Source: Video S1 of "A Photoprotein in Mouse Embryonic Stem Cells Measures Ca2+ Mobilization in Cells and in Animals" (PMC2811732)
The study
The authors made a mouse embryonic stem cell line (TBV2, 129S2/SvPas; clone mito c-Photina/29) carrying a mitochondrially targeted calcium-sensitive photoprotein, c-Photina, and test whether the cells can still differentiate in culture and serve as calcium reporters.

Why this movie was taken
It is part of the test of differentiation under conditions meant to favour cardiomyocytes. Embryoid bodies were formed in hanging drops (300 cells per drop) for 2 days, kept in suspension for 3 more days, then plated on gelatin-coated dishes at day 5. This one was filmed at differentiation day 15. No stimulus is mentioned. It is a single-panel transmitted-light view (related still images in the paper are phase contrast; the mode for the movie is not stated). The orange-brown tint is not described as a marker, and photoprotein light is not described as being recorded here. Frame interval, duration and scale are not given; there is no printed clock or scale bar. 196 frames, 320 by 240 pixels.

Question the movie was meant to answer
Do cells in the plated embryoid body show any movement at this stage, and if so, where and with what pattern over time?

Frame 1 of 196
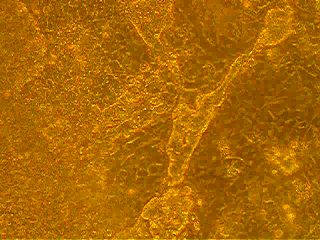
This culture is the outgrowth of a day-15 embryoid body, in which mouse embryonic stem cells have had ten days attached to gelatin to spread and diversify. The cells have sorted into thick and thin tissue: a branching, bright-edged cord bridges compact, multicellular masses, while flatter cells with thin, elongated outlines surround it and a denser, granular region lies on the other flank. The cord's smooth, drawn-out margins suggest that its cells adhere to one another and may be under tension, though shape alone cannot identify them as muscle, endothelium or another lineage.

In other embryoid bodies, mesoderm-derived cardiomyocytes commonly contract by this age. Membrane depolarisation admits calcium through L-type channels, which triggers more release from the sarcoplasmic reticulum; calcium binding to troponin lets myosin pull on actin, and gap junctions spread the excitation so that neighbours shorten together. Mitochondria take up some of that calcium, which is why a mitochondrial photoprotein could be useful here, but this view reports shape only.

With no stimulus mentioned, any rhythmic shortening would probably be spontaneous. A single frame cannot distinguish resting from contracted tissue, so it serves as the reference: repeated, recoverable displacement would suggest beating, whereas slow, one-way change would suggest migration or remodelling.

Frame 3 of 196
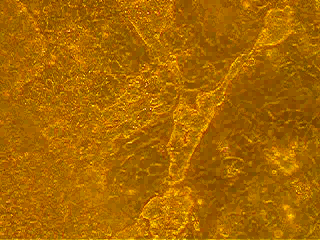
The cord makes one very small adjustment and then holds still. Between the first and second frames its fork, its middle and the lower compact mass all shift slightly, with the fork moving away from that mass, while the flat cells and granular tissue stay in register. The move is less than a tenth of the cord's width, but because attached parts move together and their neighbours do not, it is probably real re-lengthening rather than compression flicker or stage drift. From the second frame to the third nothing measurable changes, and the cord keeps its fork and attachments.

A muscle finishing a relaxation as the recording begins would look like this: in cardiomyocytes, the last calcium is pumped back into the sarcoplasmic reticulum or out of the cell, crossbridges let go, and pacemaker-like cells drift back toward threshold. A non-contractile cord easing under tension could also give so small a change. So short a stretch, with no known frame interval, cannot separate the two, and no full contraction has yet been seen.

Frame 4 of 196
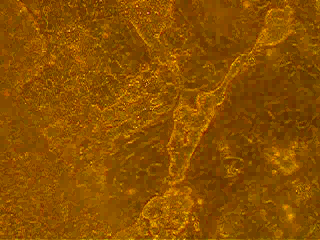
The outgrowth is still mechanically quiet: no group of cells shortens, and none is pulled toward a neighbour. The cord's fork, its narrow limb and its joins to the compact masses stay where they were. The rounded cells and granular cluster on the flatter side also keep their spacing. If a strong contraction were under way in the cord, its attached neighbours would probably be dragged along with it, so their stillness argues against one at this moment, though a weak twitch could be lost in the coarse texture.

The whole field dims together, which points to lamp or camera exposure rather than to calcium or a change in cell thickness. Any cardiomyocytes here could still be in diastole, with myosin largely kept off actin while cytosolic calcium is low, but nothing yet shows that this tissue can contract.

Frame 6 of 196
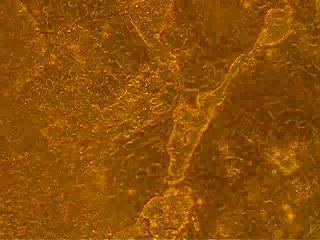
The outgrowth still shows no clear contraction. The cord keeps its length and width, and its narrow limb and lower end remain joined to the same compact masses. The notch at the fork looks darker and the cord's edges look cleaner, but neither margin moves inward and the flat cells alongside are not pulled with it, so this is more likely a change in image compression than shortening.

The cord therefore seems to be holding a steady balance between its own tension and its anchorage to neighbouring tissue. In cardiomyocytes that would fit the interval between beats, when low cytosolic calcium leaves troponin–tropomyosin blocking most myosin binding. In fibroblast-like or endothelial cells, steady actomyosin tension could maintain the same shape. The frames do not separate these possibilities, and movement too small for this resolution remains possible.

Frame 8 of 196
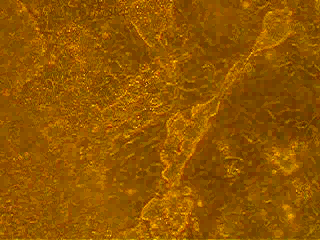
The broad part of the cord has now contracted, the first clear sign that this outgrowth contains tissue able to shorten quickly. Its forked end is drawn toward the lower compact mass, shortening the cord by about an eighth, and the side facing the granular tissue changes from nearly straight to scalloped and bulging, as expected when cells shorten along the cord while keeping their volume. The narrow limb follows about a third as far and the upper mass only about a tenth, so the limb is probably being stretched by the pull.

The movement is not limited to the cord. A fainter strand running from the fork along the granular tissue jerks with it. The lower mass shifts slightly away from the cord, whereas a passive anchor would be dragged toward it, so tissue in or beyond that mass is probably shortening too. Flat cells stay in place, which rules out stage drift or refocusing.

Most of the displacement is complete within one frame. Such an abrupt, coordinated pull fits a calcium transient releasing troponin's block on myosin across coupled cardiomyocytes, and makes steady tension or migration unlikely. Calcium is not recorded, though, other muscle types remain possible, and rhythmic beating is still unproven.

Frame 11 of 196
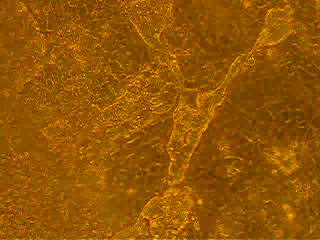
The cord is now relaxing, so the shortening was a reversible twitch. Its forked end moves back away from the lower compact mass, the scalloped flank smooths toward its earlier straight line, and the narrow limb, taut at peak shortening, slackens into a gentle curve, supporting the idea that it was being stretched. Flat cells nearby stay put throughout.

The tissue does not relax all at once. When the fork, limb and upper mass are already about halfway back, the lower compact mass is at its greatest displacement away from the cord, and it returns only in the next frame. The lower tissue may be activated later or stay active longer; it may also slip further away as the cord's opposing pull fades.

Fork recovery is spread over two to three frames and tapers, whereas shortening took roughly one. Muscle twitches commonly show this asymmetry: calcium release is abrupt, but clearing it, in cardiomyocytes through SERCA and sodium–calcium exchange, takes longer, and crossbridges detach as troponin loses calcium. Elastic recoil probably helps re-lengthen the cord.

This cycle argues strongly against migration or remodelling. One twitch fits cardiomyocytes but does not exclude skeletal-type muscle, and repetition needs a second beat.

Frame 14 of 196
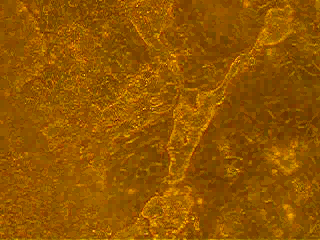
The cord has finished relaxing and is mechanically quiet again. Its fork, straightened flank and lower attachment hold their positions across these frames, and the narrow limb keeps its slack curve toward the upper mass. Its outline sharpens slightly after the first of these frames, but its ends do not move, so this is not a second pull. The tissue has settled close to its pre-twitch shape, which suggests that its attachments stretched elastically rather than slipping.

If these are cardiomyocytes, this pause is diastole: cytosolic calcium is probably low, the sarcoplasmic reticulum is refilling, and L-type channels and ryanodine receptors are recovering from the last beat. Pacemaker-like cells may be depolarising slowly toward threshold, driven by HCN current and sodium–calcium exchange, but that would leave no visible trace here. The twitch was brief, with quiet periods on both sides, as an intermittent beater would show. A second, similar contraction would show that it repeats; a regular rhythm would need several intervals.

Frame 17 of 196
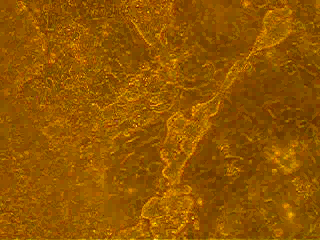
The cord contracts a second time, so it is a repeating, spontaneous beater. After one more quiet frame, its forked end is pulled down toward the lower compact mass and its flank buckles into the same scallops as before. The narrow limb straightens, and the upper mass is drawn into a teardrop where the limb joins it, as expected if the pull passes through their junction. The fainter strand along the granular tissue moves with the fork, and the lower mass again begins to shift away from the cord. Flat cells alongside stay put. Shortening takes only one to two frames, and the cord blurs midway, probably because it moves during the exposure.

The matching sites, directions and shape suggest that the same coupled cells were recruited, probably by a pacemaker-like group reaching threshold and firing another calcium transient. The beats are nine to ten frames apart, long enough for full relaxation between them. This strengthens the cardiomyocyte reading, though spontaneously twitching skeletal-type myotubes remain possible, and a single interval says nothing yet about regularity.

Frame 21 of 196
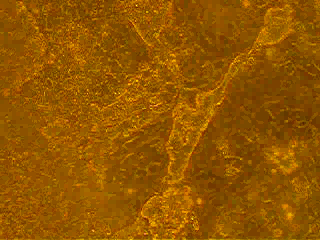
The cord relaxes from its second beat and regains almost its full length. It stays shortened for about one more frame, with the flank still scalloped. Its forked end then moves back away from the lower compact mass, most of the way in a single frame, and only small re-lengthening follows as the flank straightens. The narrow limb loses its taut line and bends again, so the load on it has dropped.

This repeats the first beat's quick pull and slower, tapering release. In cardiomyocytes, SERCA and sodium–calcium exchange would now be lowering cytosolic calcium, letting troponin–tropomyosin block myosin again while titin and the stretched neighbouring tissue pull the cord out. Because the fork returns close to its earlier resting position, two beats have caused no obvious slippage at the attachments. The separate, fully released twitches argue against sustained or fused contraction, but they do not identify the muscle type, and a third beat is needed to compare intervals.

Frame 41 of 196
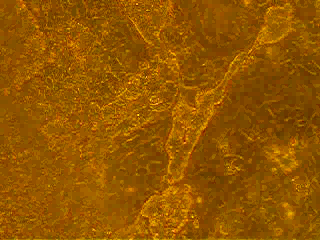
The cord keeps beating in the same way, but not at even intervals. It shortens twice in this stretch, first about nine frames after the previous beat and then after a longer gap of about twelve. In that second rest the tissue lies still for about nine frames instead of the usual six or so, then blurs as the pull starts, its fork is drawn toward the lower compact mass and the same flank buckles into scallops. Within two frames of peak shortening it has re-lengthened almost to its resting outline, with both attachments intact and the flat cells unmoved relative to it.

The contraction after the longer gap has the same size and form as the others, so the delay probably arose before the muscle was triggered, for example in a pacemaker-like group that reached threshold more slowly, rather than in the contractile machinery. Repeated full recovery suggests that calcium is being cleared and the sarcoplasmic reticulum refilled before each discharge, with no obvious fatigue. The unchanged pattern points to stable coupling among the same cells. It still fits cardiomyocytes, although uneven timing is also possible in twitching myotubes, and without markers or electrical recordings the identity stays an inference.

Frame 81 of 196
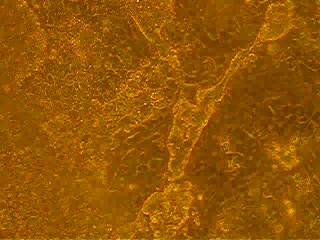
The cord is still beating from the same site, with no sign that its contractile machinery or attachments are failing. It shortens four times in this stretch. The first three follow at nine to ten frames, but the last comes after about twelve, so prolonged rests recur. Each time the fork is pulled toward the lower compact mass and the flank scallops as before, and within two to three frames it is almost back to its resting outline, while the flat cells do not move with the beat.

The fork recovers much of its position while the lower flank is still buckled and the lower mass is at its greatest shift away from the cord. The lower mass peaks about one frame after the fork in every beat here. Passive unfolding of the flank may contribute, but it would not by itself pull the lower mass away, so muscle at the lower end is probably activated later or stays active longer.

Mostly even intervals broken by an occasional long one suggest a pacemaker-like source that usually reaches threshold on time and is sometimes slow. Continued full relaxation suggests that calcium removal is keeping pace with release, as in healthy cardiomyocytes.

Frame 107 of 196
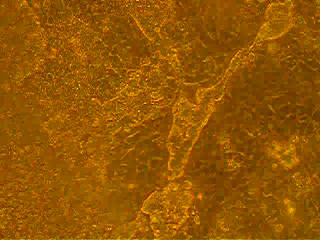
The cord skips or delays a beat, the longest pause so far, and then resumes with no sign of fatigue or remodelling. It beats once on time, about nine frames after the last, then lies still for about thirteen frames before shortening again. That interval of about 17 frames is nearly two ordinary cycles. In the pause no visible part of the outgrowth twitches, neither limb, upper mass, side strand nor lower mass; the cord only creeps very slightly longer. So either the pacemaker-like cells failed to fire, or their signal was blocked before reaching any muscle in view. Frames missing from the recording could also distort the gap.

The beat that ends the pause is ordinary: the fork is drawn toward the lower compact mass, the flank scallops, and partway through relaxation the fork is rising while the lower flank still bulges and the lower mass is still displaced. Its size is close to that of earlier beats, so the pause neither weakened nor clearly strengthened the muscle.

A thin strand just above the fork stays put while the cord moves past it, so force is reaching some neighbours but not all. The repeated, reversible beating still favours cardiomyocytes, but its rhythm is plainly uneven.

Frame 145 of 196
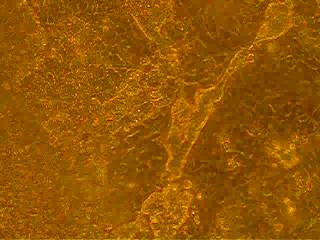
The cord is a working, coupled beater that has settled into a nearly even rhythm. It contracts four times in this stretch, each nine to ten frames after the last, with no prolonged rest and no drift in its resting length or attachments. It lies quiet for about five or six frames, its fork is pulled toward the lower compact mass, the flank buckles and the narrow limb straightens. The shortening holds for about two frames before the fork springs back mostly in one, leaving the lower flank bulging.

Differences of a frame or less between these cycles are at the limit of timing, so they do not show real variation. The return to even spacing after a long pause suggests that the pause left no lasting change in the pacemaker-like source or in coupling. Its rate probably depends on how quickly the membrane is brought to threshold: in mouse ES-derived ventricular cardiomyocytes, blocking L-type channels or sodium–calcium exchange stopped beating, while blocking HCN current only slowed it (PMC6042741). Stable recovery suggests that calcium removal, ATP supply and adhesion are keeping up. This supports cardiomyocytes without proving it.

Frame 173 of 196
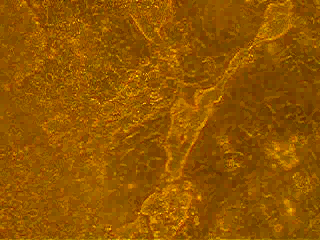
The cord keeps its even rhythm, with the same resting length, attachments and pattern of shortening. Three beats follow one another at nine to ten frames. After each, the tissue rests for about five or six frames, then its fork is pulled toward the lower compact mass while the flank buckles and the narrow limb straightens. Shortening holds for about two frames, and the fork springs back mostly in one. The flat cells and the thin strand above the fork stay put, while the side strand along the granular tissue moves with the cord.

The lower compact mass again shifts away from the cord and reaches its peak about a frame after the fork. The same order from beat to beat suggests that excitation or force spreads along a fixed path through the same coupled cells, probably from a constant pacemaker site, although frames this far apart cannot show where it starts. Calcium removal probably finishes well before the next discharge.

Regular spacing over several beats strengthens the cardiomyocyte reading, though lineage is still inferred from movement alone.

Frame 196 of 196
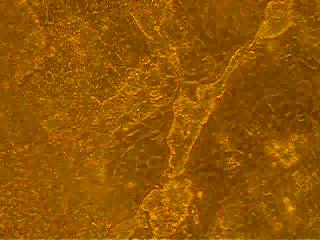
The cord ends the movie in diastole-like rest after two more spontaneous beats, still relaxing fully. Both follow at about nine frames, continuing the even rhythm. From the same slack outline, the fork is pulled toward the lower compact mass and the flank scallops. The shortening lasts about three frames, then the fork springs back mostly in one and only small straightening follows, while the flat cells stay put.

Across the movie, then, movement involves a connected set of parts: the cord, its narrow limb and upper mass, the side strand along the granular tissue, and the lower compact mass. The lower mass moves away from the cord and peaks about a frame late, so it probably contains or adjoins active muscle rather than serving as a fixed anchor. Beating is mostly even, with a few prolonged rests earlier on, and shows no visible fatigue. A coupled cardiomyocyte network is the likeliest source, with a pacemaker-like group triggering each calcium transient and SERCA and sodium–calcium exchange ending it. Twitching skeletal-type or other muscle cells are less likely, but shape alone cannot exclude them. Calcium itself is not shown, and without a frame interval the beat rate stays unknown.

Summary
The cord is part of a coupled contractile tissue in the day-15 outgrowth, most likely a cardiomyocyte network whose pacemaker-like cells trigger shared calcium transients. Frame 1 probably catches the tail of an earlier beat, because its slight displacement matches the end of later relaxations. Frames 2–6 are still, and the first full contraction appears by frame 7 and is nearly over by frame 10. There are 19 complete contractions, each about three frames long, with full relaxation between them. Each time the cord shortens by about an eighth, its fork is pulled toward the lower mass, its flank buckles and the narrow limb stretches, down to the last beat near frame 190.

Most intervals are nine to ten frames, but two last about 12 (before the beats at frames 38 and 78) and one about 17 (frames 87–104). After that the rhythm is nearly regular. The whole field also drifts slowly and equally on both flanks, probably with the stage; with that allowed for, flat cells and granular tissue do not move with the beat.

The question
Yes. Movement occurs in the branched cord, its narrow limb and upper mass, a fainter side strand along the granular tissue, and the lower compact mass. Most surrounding cells stay still. Frames 8 and 17 show the shortened state; frames 1, 107 and 196 show rest or near-rest. The pattern is repeated, reversible twitching: quick shortening, somewhat slower relaxation, then a longer rest, with three prolonged pauses before a steadier second half. The movie answers clearly whether, where and in what pattern movement occurs. It does not give beats per minute, because the frame interval is missing, and supports cardiomyocyte identity only by inference. No stimulus is mentioned, so the beating is probably spontaneous.

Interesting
1. The early rhythm includes pauses. The 17-frame one is nearly two cycles, and no visible part of the tissue twitches in it, so a beat probably failed to fire or was blocked before any muscle in view; the 12-frame ones suggest slower pacemaker depolarisation. No frames are repeated, but lost frames cannot be excluded. I am fairly confident of the uneven spacing, not of its cause. The study's day-20 embryoid body is also uneven, with intervals of 12 to 31 of its own frames. Timestamped voltage or calcium imaging could test this. Blocking sodium–calcium exchange and HCN current separately would help, since in mouse ES-derived cardiomyocytes the first stopped beating and the second only slowed it (PMC6042741).

2. The lower compact mass moves away from the cord and peaks about one frame after the fork, while the lower flank is still bulged. A passive anchor would be drawn toward the cord, so muscle in or beyond the mass probably contracts too, activated later or active longer. The order repeats in every beat, so I am confident of the lag but not of its mechanism; the mass may also slip further as the cord's opposing pull fades. Fast calcium imaging along the cord could separate these.

3. The narrow limb lengthens as the cord shortens: displacement falls from the fork to about a third in the limb and a tenth in the upper mass. This suggests that they carry load without contracting strongly. My confidence is moderate. Cutting the limb, then staining for cardiac troponin T and connexin 43, would test whether they beat independently and could be electrically coupled.

